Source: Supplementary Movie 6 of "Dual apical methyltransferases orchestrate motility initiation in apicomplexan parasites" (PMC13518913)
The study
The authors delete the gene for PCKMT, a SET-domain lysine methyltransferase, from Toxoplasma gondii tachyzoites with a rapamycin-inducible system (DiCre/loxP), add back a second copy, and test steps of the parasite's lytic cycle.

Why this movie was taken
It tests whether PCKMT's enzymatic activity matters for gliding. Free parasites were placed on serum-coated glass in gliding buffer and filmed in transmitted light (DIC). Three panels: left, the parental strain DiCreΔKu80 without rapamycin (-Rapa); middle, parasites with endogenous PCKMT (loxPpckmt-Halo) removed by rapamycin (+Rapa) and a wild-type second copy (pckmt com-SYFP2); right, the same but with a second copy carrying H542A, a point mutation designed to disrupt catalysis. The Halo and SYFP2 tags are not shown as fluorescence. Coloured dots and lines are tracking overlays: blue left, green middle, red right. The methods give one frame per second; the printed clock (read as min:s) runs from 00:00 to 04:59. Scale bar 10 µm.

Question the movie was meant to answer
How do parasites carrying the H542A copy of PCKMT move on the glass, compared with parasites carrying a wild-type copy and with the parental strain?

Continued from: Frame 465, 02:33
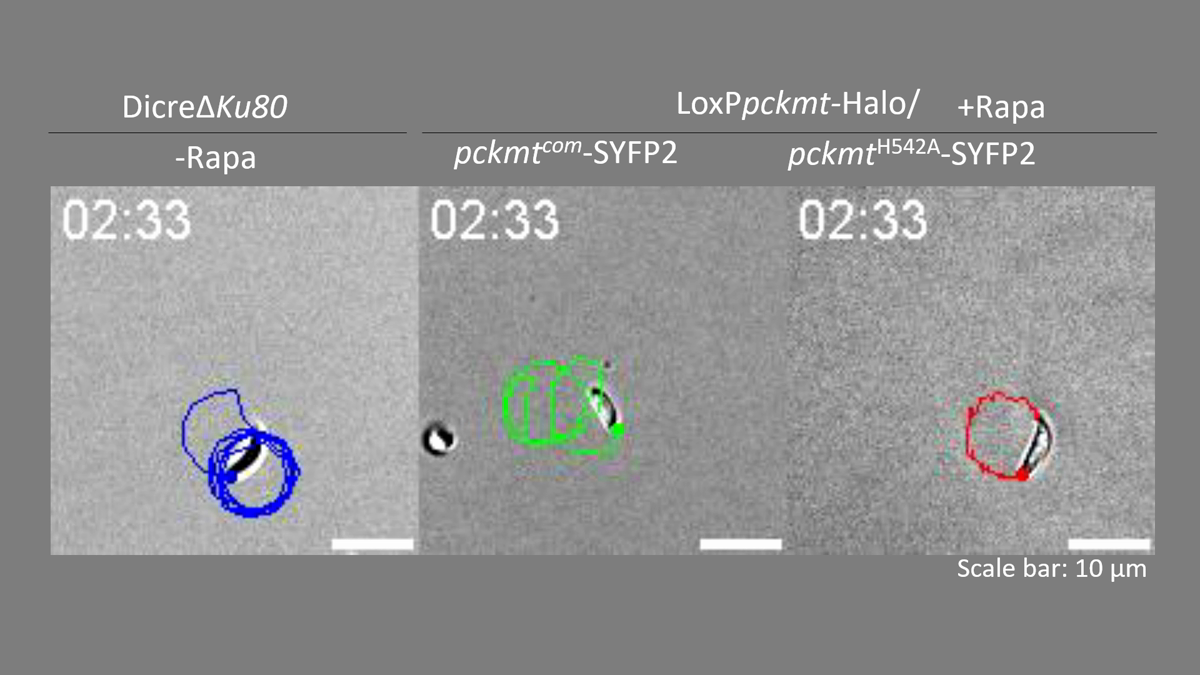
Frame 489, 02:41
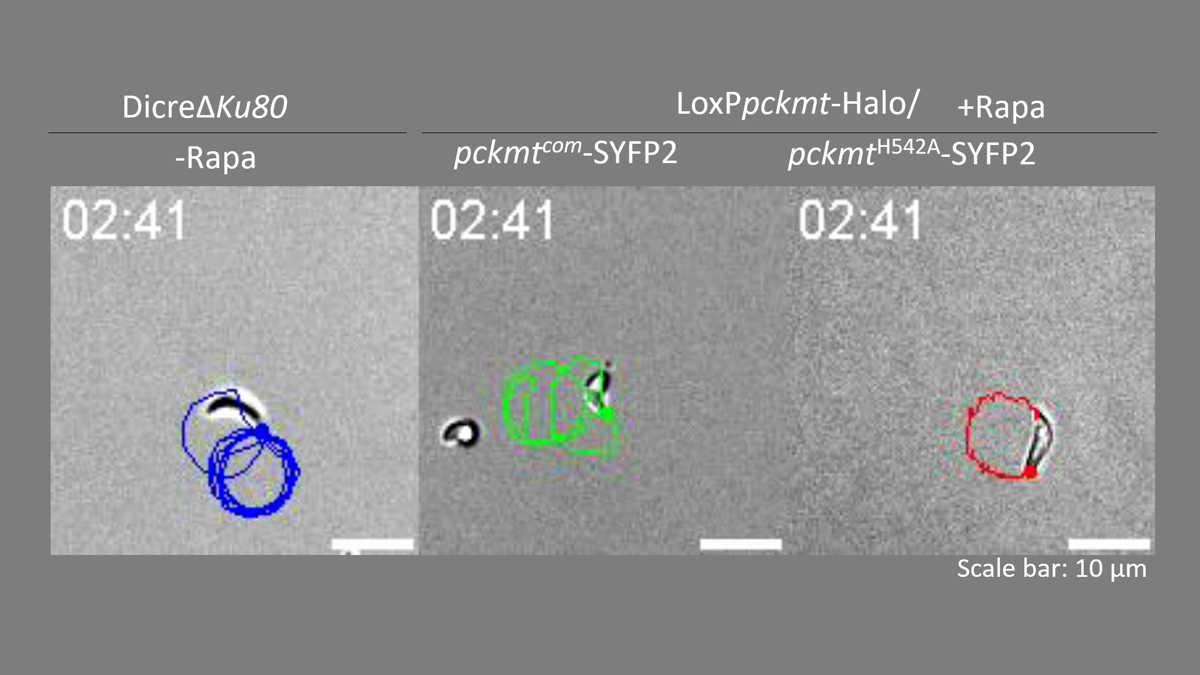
The parental parasite sustains its drive through a change of track: it crosses its old circle and curls roughly 100° counterclockwise, starting a second lap of the newer loop. Its rear moves about 7 µm in 8 s, but the marker briefly sits off the body at 02:37 and then catches up. Some rear pauses and jumps that I earlier attributed to adhesin grip and release may therefore be tracking lag.

The H542A parasite edges forward only about 1 µm, mostly after 02:37, while its crescent turns roughly 10° counterclockwise. Its motor is still engaged after the last burst, with weak output close to its 0.12 µm/s average.

The complemented parasite's rear moves only about 2 µm and nearly halts from 02:35 to 02:39; its body looks shorter by 02:41, probably tipping up again. Over this window its travel barely exceeds H542A's, so the difference between them rests on longer runs. Its neighbour stays round until 02:37, then becomes a bean shape that changes orientation and shifts 2–3 µm, consistent with tilting or twirling on a small contact.

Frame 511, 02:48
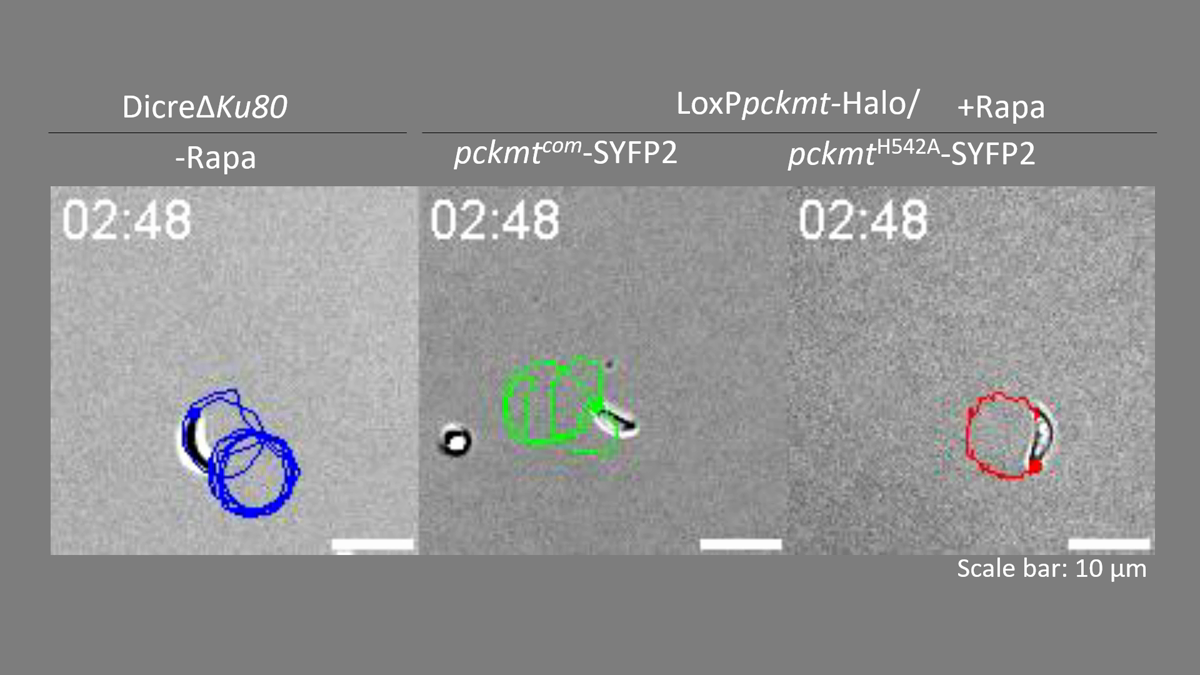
The parental parasite keeps gliding on its newer loop, but with a start-stop rhythm. From 02:41 to 02:43 its body barely moves while the marker catches up about 2 µm, so that step is probably tracking lag. The cell then accelerates, its rear covering 7–8 µm in the last 3 s and its body turning roughly 90° counterclockwise. Its contacts probably held and then released.

The complemented parasite makes another tip-and-flip: it is nearly round at 02:42, flat again by 02:43, and by 02:45 its free end lies on almost the opposite side of the rear. The flip is too fast to show its direction, but the rear moves only about 2 µm, fitting a posterior pivot. Its neighbour's protruding end swings clockwise until 02:43, the direction reported for upright twirling in wild-type tachyzoites; the shapes are ambiguous thereafter.

The H542A parasite gains only about 1 µm, mostly after 02:43, without a comparable glide or flip. Its output remains weak rather than absent.

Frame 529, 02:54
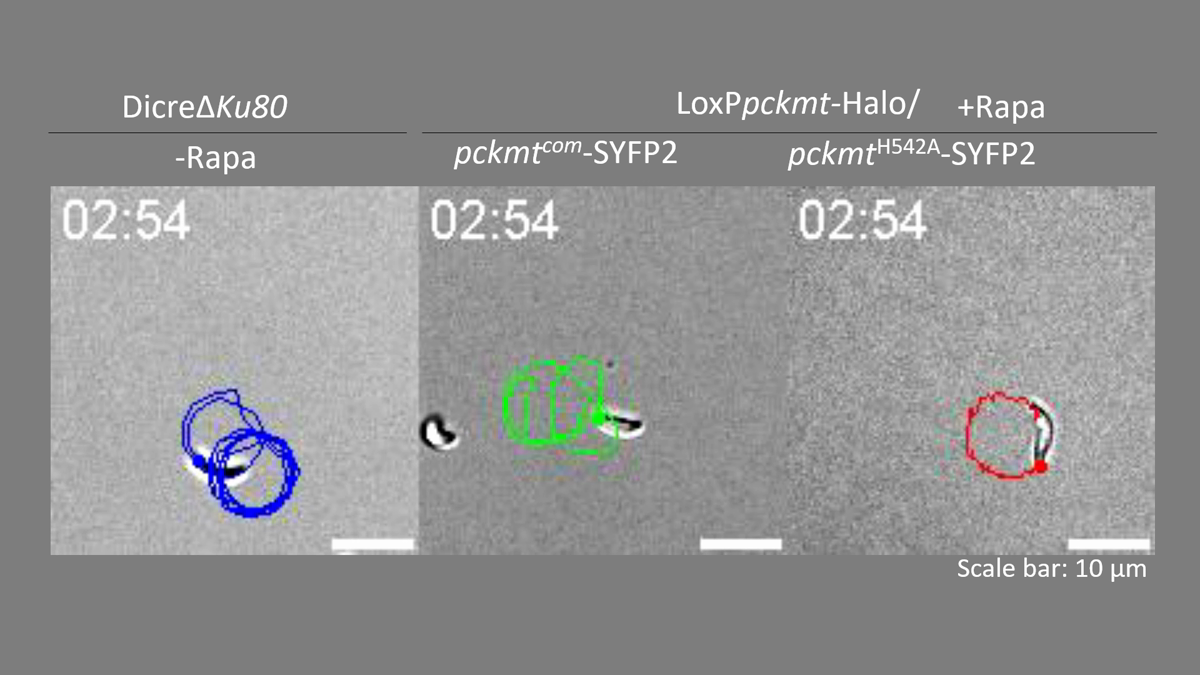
The parental parasite keeps its motor engaged through an uneven second lap of the newer loop, its body turning about 65° counterclockwise as its front crosses the old circle. Its rear moves about 2 µm by 02:50, only about 1 µm by 02:52, then more than 3 µm by 02:54. The front edges forward during the slow phase, so drive continues; rear contacts probably release late, though tracking lag could contribute. The lap nearly retraces the previous one, showing stable turning geometry.

The H542A parasite gains under 1 µm, mostly by 02:50, then holds still. In nearly three minutes its rear has traced about three quarters of one circle, so steering remains intact while output stays low.

The complemented parasite, without another flip, moves its rear only about 1 µm and turns roughly 15° counterclockwise, so this window alone would not separate it from H542A. Its neighbour goes from round to bean-shaped, reorienting and shifting back and forth by about 2 µm, which fits rocking or twirling about a small contact.

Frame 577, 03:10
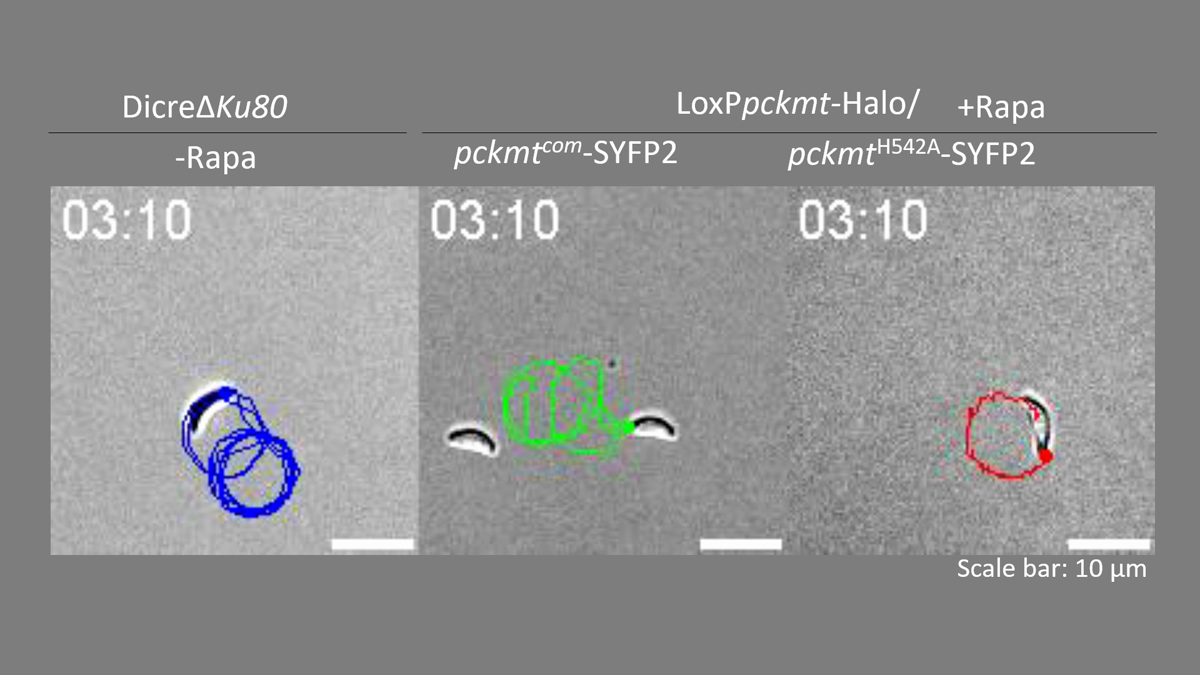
The parental parasite goes from a creep to a fast glide, so its motor stays engaged through the slow phase. Its rear moves about 1–2 µm by 02:59 while the front inches on; its body then shoots round the loop, leaving the marker more than 3 µm behind at 03:02 (tracking lag), before slowing after 03:07. The rear covers about 20 µm over the interval and the crescent turns more than half a circle counterclockwise. Rear contacts probably held, then released.

The H542A parasite keeps its contact and heading but gains only about 1.5 µm (0.1 µm/s), with a slight counterclockwise turn. It has no comparable release into fast gliding, which still fits weak force or slow adhesin turnover.

The complemented parasite also travels little, about 4 µm, but it doubles its pace to roughly 0.3 µm/s after 03:04. From about 03:01 its front drifts clockwise and by 03:10 its curvature appears reversed, so it has probably rolled about its long axis, the slow phase of a helical cycle. Its neighbour goes from round at 02:56 to a flat crescent by 03:02, then barely moves, so lying along the glass is not enough to start gliding.

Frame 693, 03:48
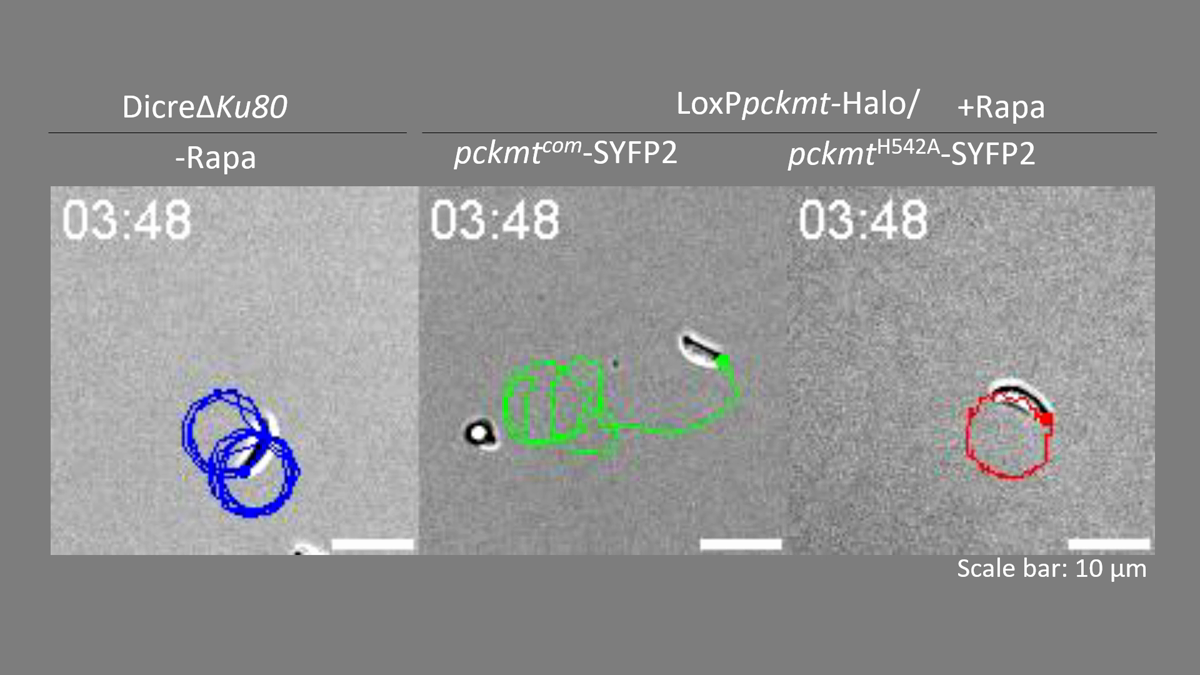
The H542A parasite has now almost closed its first circle, a lap the parental cell finished in under 20 s, so its defect remains one of pace, not steering. Its rear rests until about 03:18, creeps steadily until about 03:41, then almost stops, covering 4–5 µm (0.12 µm/s) with a counterclockwise turn near 45°. This longer, gentler advance shows its motor need not work only in bursts.

The complemented parasite recovers from its slow phase and leaves its old site. Its front lifts around 03:16 and flips counterclockwise; the rear runs nearly straight for about 10 µm, then curls counterclockwise through further lifts at about 03:30 and 03:44 until the body points almost backward. Its rear covers about 20 µm (0.5 µm/s) despite a pause from 03:35 to 03:41. Small clockwise leans alternate with counterclockwise flips, so this is probably helical gliding. Its neighbour lifts by 03:23 and stays round, consistent with standing upright.

The parental parasite makes a little over one and a half laps of its newer loop at roughly 1.3 µm/s, slowing around 03:21–03:29.

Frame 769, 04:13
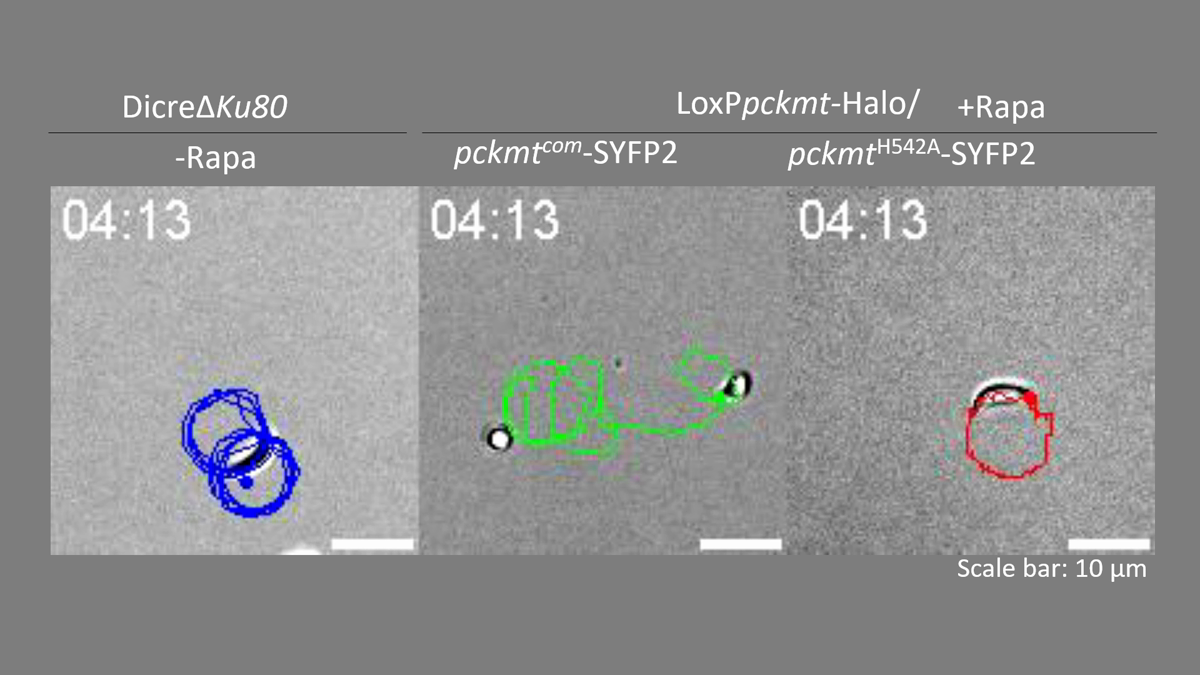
The H542A parasite re-engages after another long stall, so even after four minutes its motor can still be recruited. Its rear holds still until about 04:05, then advances roughly 3 µm by 04:13 (near 0.4 µm/s) as the crescent turns about 20° counterclockwise. Its rear has now come round past its starting bearing, closing the first circle, yet it averages only about 0.13 µm/s here. Such rests and late pushes fit adhesive contacts that are slow to release or drive that is intermittently recruited; this view cannot separate them.

The parental parasite stays on its newer loop and makes about four fifths of another lap, at roughly 1 µm/s, ending near the crossing with its original circle. The loop has the same radius as that circle, about 4.8 µm, so curvature is probably set by the cell body rather than by the site on the glass. At 04:13 the marker is off the body.

The complemented parasite curls through more than 200° counterclockwise in a tighter loop, about 3 µm in radius, covering about 14 µm (0.5–0.6 µm/s) with a lift around 04:06, then shortens by 04:13, probably tipping up again. Its neighbour briefly elongates, then rounds up again, staying near its site.

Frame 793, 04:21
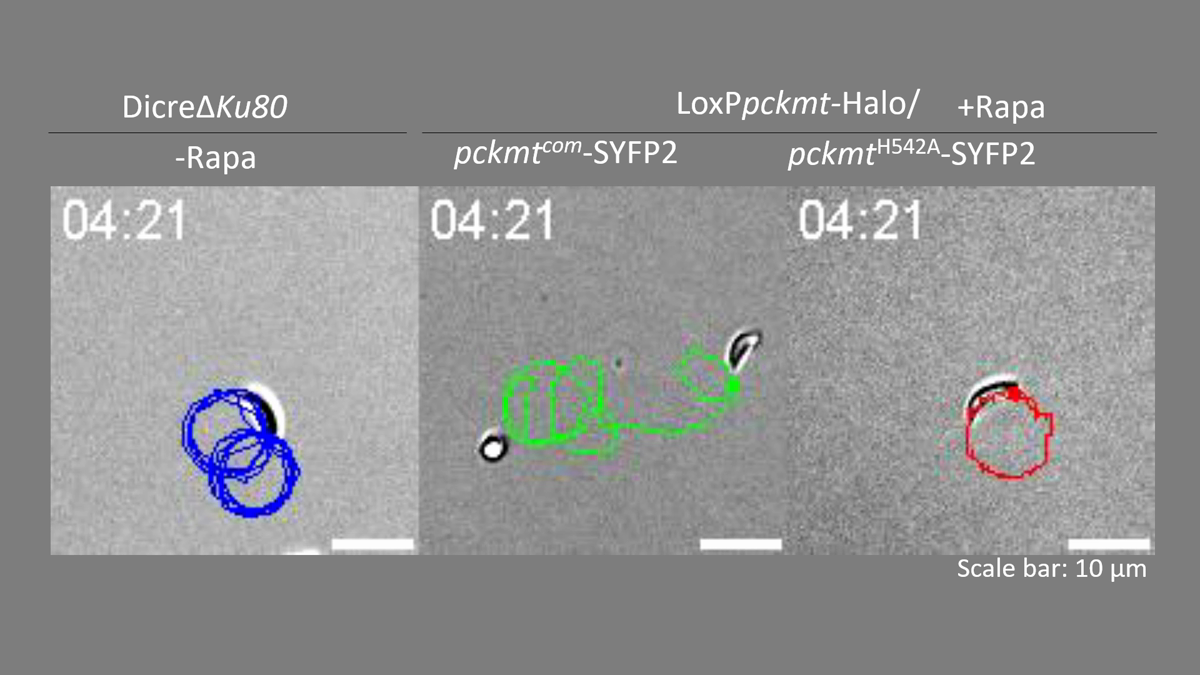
The H542A parasite extends its late push instead of stalling at once, so its motor can keep working for more than a few seconds. Its rear creeps less than 1 µm by 04:18, then gains over 1 µm in 3 s (about 0.4 µm/s) as the crescent turns roughly 20° counterclockwise. Both ends move along the same curve, so force is being transmitted through the whole cell, only weakly or intermittently.

The parental parasite is in one of its slow phases: it lingers near the crossing of its two loops until about 04:15, then slides 5–6 µm up the far side of the newer loop. Its contacts probably held, then let go.

The complemented parasite settles from its tilt by 04:15, pauses, then moves outward from its loop after 04:18, its front leaning 15–30° clockwise. Against its overall counterclockwise course, this matches the clockwise leans that preceded its earlier flips, so it is probably rolling in a helical cycle. Its neighbour stays mostly round and shifts only about 1 µm.

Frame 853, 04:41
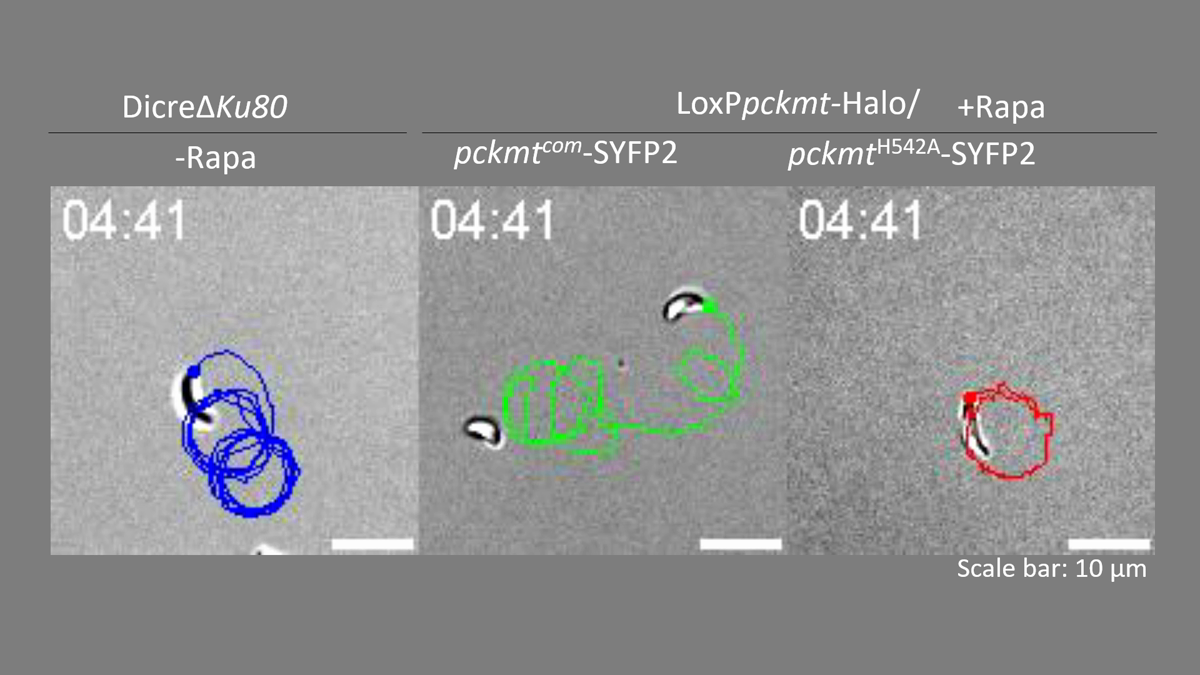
The H542A parasite has closed its first circle and now retraces its start, in one of its most productive stretches. Its rear advances about 2 µm by 04:27, rests until about 04:34, then gains over 3 µm by 04:41, while the crescent turns roughly 80° counterclockwise. That is near 0.27 µm/s, about twice its usual average, so its motor still engages late in the recording. But one lap has taken over four minutes, which fits poorly sustained force or slow adhesin turnover with steering preserved.

The parental parasite leaves its newer loop. By 04:29 it has swung outward and it nearly holds there until 04:34; then it arcs counterclockwise above that loop and turns back onto its far side. Its rear covers about 18 µm; part of the final jump is tracking lag, since the marker trails the body at 04:37.

The complemented parasite's clockwise lean ends in a counterclockwise flip by 04:24, and it moves on in a wide counterclockwise arc, covering 10–12 µm (0.5–0.6 µm/s) with a pause after 04:34. A second clockwise lean and flip follow at 04:36–04:40. Its neighbour, round until 04:34, tips into a bean shape without clear gliding.

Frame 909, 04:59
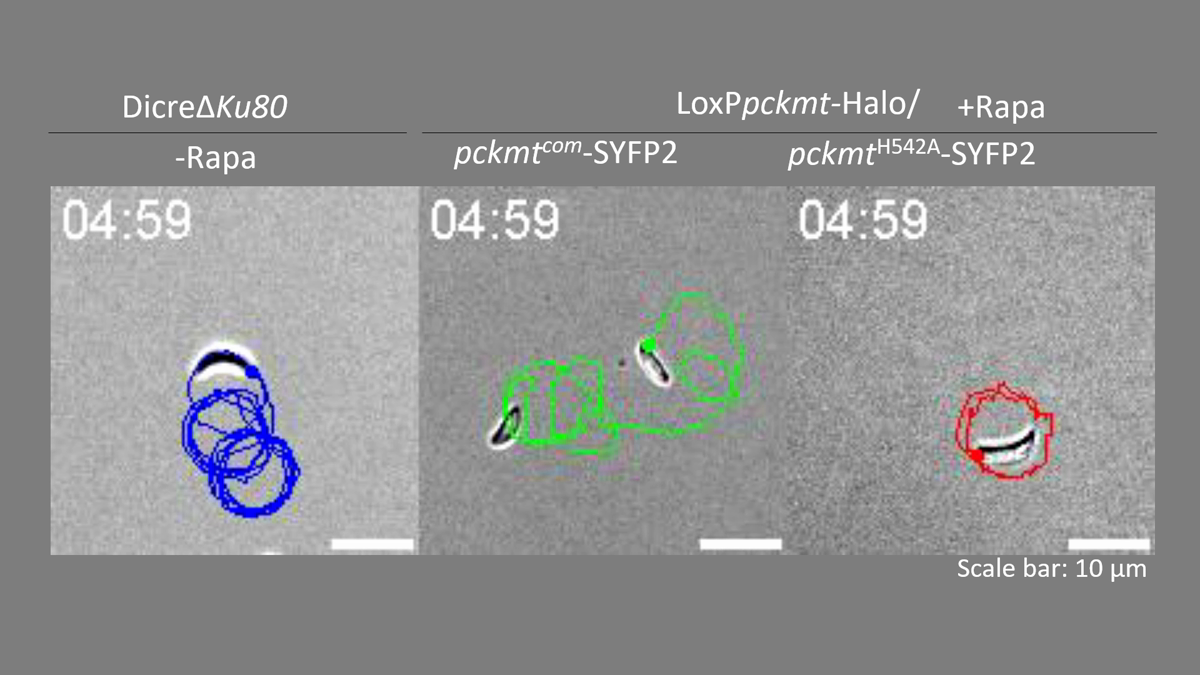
The H542A parasite now makes its longest strong run, so its motor can sustain drive for more than ten seconds. Between about 04:45 and 04:57 its rear moves at roughly 0.4–0.9 µm/s, then slows, covering about 8 µm while the crescent turns roughly 90° counterclockwise on a track about 1 µm outside its first lap. That overlaps the complemented parasite, whose rear covers about 12 µm (0.6 µm/s) on a wide counterclockwise arc, tilting around 04:57. Intermittent recruitment of the motor or slow adhesin release therefore fits better than constantly weak force. The complemented parasite's neighbour flattens into a crescent without clear gliding.

The parental parasite turns about 270° counterclockwise, dipping through its newer loop and back onto the outer arc at roughly 1.2 µm/s.

Over five minutes, H542A completed about one and a half laps; the others travelled several times farther. This suggests that PCKMT catalysis supports efficient gliding while polarity and steering persist, but one tracked cell per strain, without visible expression of the mutant copy, cannot prove it.

